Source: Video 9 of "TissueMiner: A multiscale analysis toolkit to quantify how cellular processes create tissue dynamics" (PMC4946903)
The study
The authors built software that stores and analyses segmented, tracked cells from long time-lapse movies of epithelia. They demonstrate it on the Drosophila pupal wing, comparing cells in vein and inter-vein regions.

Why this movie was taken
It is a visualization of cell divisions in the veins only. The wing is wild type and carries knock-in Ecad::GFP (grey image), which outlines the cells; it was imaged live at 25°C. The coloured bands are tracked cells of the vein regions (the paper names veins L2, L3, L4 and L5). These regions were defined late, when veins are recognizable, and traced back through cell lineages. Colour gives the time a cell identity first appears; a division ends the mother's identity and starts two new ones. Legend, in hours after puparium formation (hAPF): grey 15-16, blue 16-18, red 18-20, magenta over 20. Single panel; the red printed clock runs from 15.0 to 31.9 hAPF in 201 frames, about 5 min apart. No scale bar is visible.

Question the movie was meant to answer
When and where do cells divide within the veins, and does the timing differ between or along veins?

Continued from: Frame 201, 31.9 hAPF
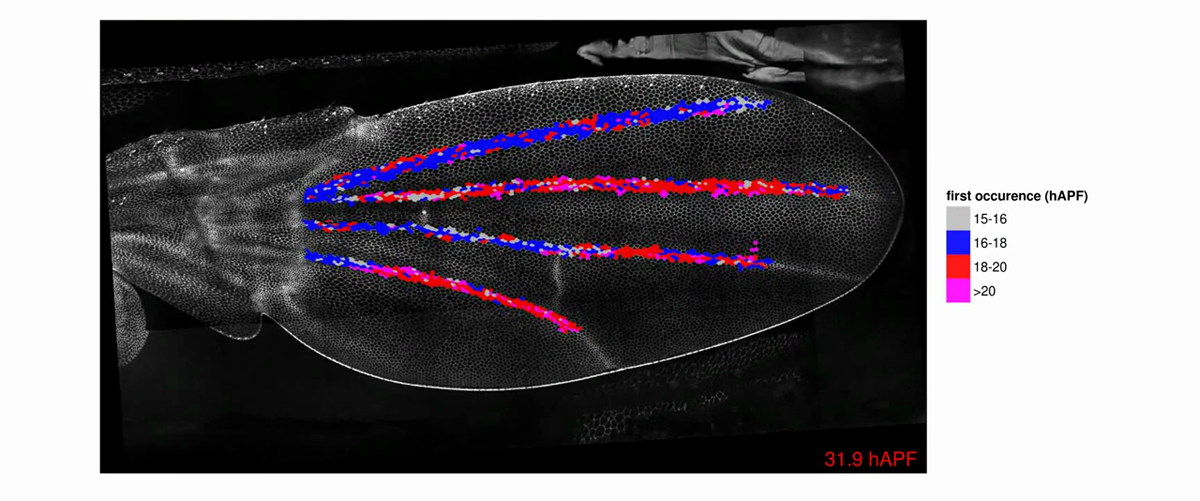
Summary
Vein-lineage cells of the wild-type pupal wing complete a staggered round of divisions, then become essentially post-mitotic while the blade elongates. Daughters born after 16 hAPF appear first in L2, proximal-to-middle L4 and proximal L5. By 17.7 hAPF they fill about 70% of L2, and division then shifts to L3, distal L4 and the rest of L5, mostly at 18-20 hAPF. Divisions become scattered after about 20.9 hAPF, with few evident after 21.8. The companion cell-generation movie of this wing confirms that most vein cells divide once from 15 hAPF onward, that 11-18% of L3-L5 was already daughters by 16 hAPF against about 4% of L2, and that the daughters born after 20 hAPF are mostly products of a second division.

Proximal ends of the bands move hingeward much farther than distal ends, so the bands lengthen by roughly 35-50% overall, nearly stopping by 31.9 hAPF. The hinge between its crease and the blade shortens by about 40% from 23.8 hAPF. Hinge contraction against cuticle attachments, known from other work (PMC4574473), would explain this, with existing cells elongating or rearranging. By 23.8 hAPF the posterior crossvein and untracked distal veins begin to stand out in Ecad::GFP, then sharpen.

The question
Timing differs both between and along veins. After 16 hAPF, L2 divides mainly at 16-18 and L3 mainly at 18-20. L4 divides early proximally and later distally; L5 divides early only at its proximal end, with its distal tip among the last. L2 and L3 start at several separate sites, arguing against a single hinge-to-tip wave.

The movie answers when and where clearly from 16 hAPF: 17.7 shows L2 ahead, 21.8 the nearly complete map, and 25.9 and 31.9 its persistence. It answers only partly overall: divisions at 15-16 hAPF share the starting class and need the companion movie, distal L4 and L5 are incompletely tracked, this is one wing, and causes were not tested.

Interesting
1. After 16 hAPF, early dividers (L2, proximal L4) and late dividers (L3, distal L4, most of L5) partly resemble the veins that, in adult wings, bulge ventrally and dorsally respectively. Division timing may reflect which surface will form the prominent vein. This is speculative, and weakened because L3 and L5 divide ahead of L2 at 15-16 hAPF and L4 is mixed. Image the opposite surface, and alter Iroquois genes, which act in L3 and L5.

2. Despite division and lengthening, the total apical area of L2 falls by about a quarter and of L3 and L5 by about a fifth, nearly all by 23.8 hAPF; L4 falls similarly but mostly recovers. The companion cell-area movie shows vein cells staying small while inter-vein cells enlarge again. Vein cells therefore probably constrict apically before the veins stand out, then hold their size. Confidence is moderate, as cells lost from tracking could contribute; image in depth and perturb myosin.

3. Starting-class cells persist at L2's distal tip and in L4 beside the anterior crossvein region, and the companion movie shows that most of them had divided before 16 hAPF. Proximal L3 beside the same region differs: about half or more of its starting-class area belongs to cells that never divide in the movie. They may arrest early, perhaps near sensory precursors, which is a guess. Start imaging earlier, with FUCCI and neuralized reporters.

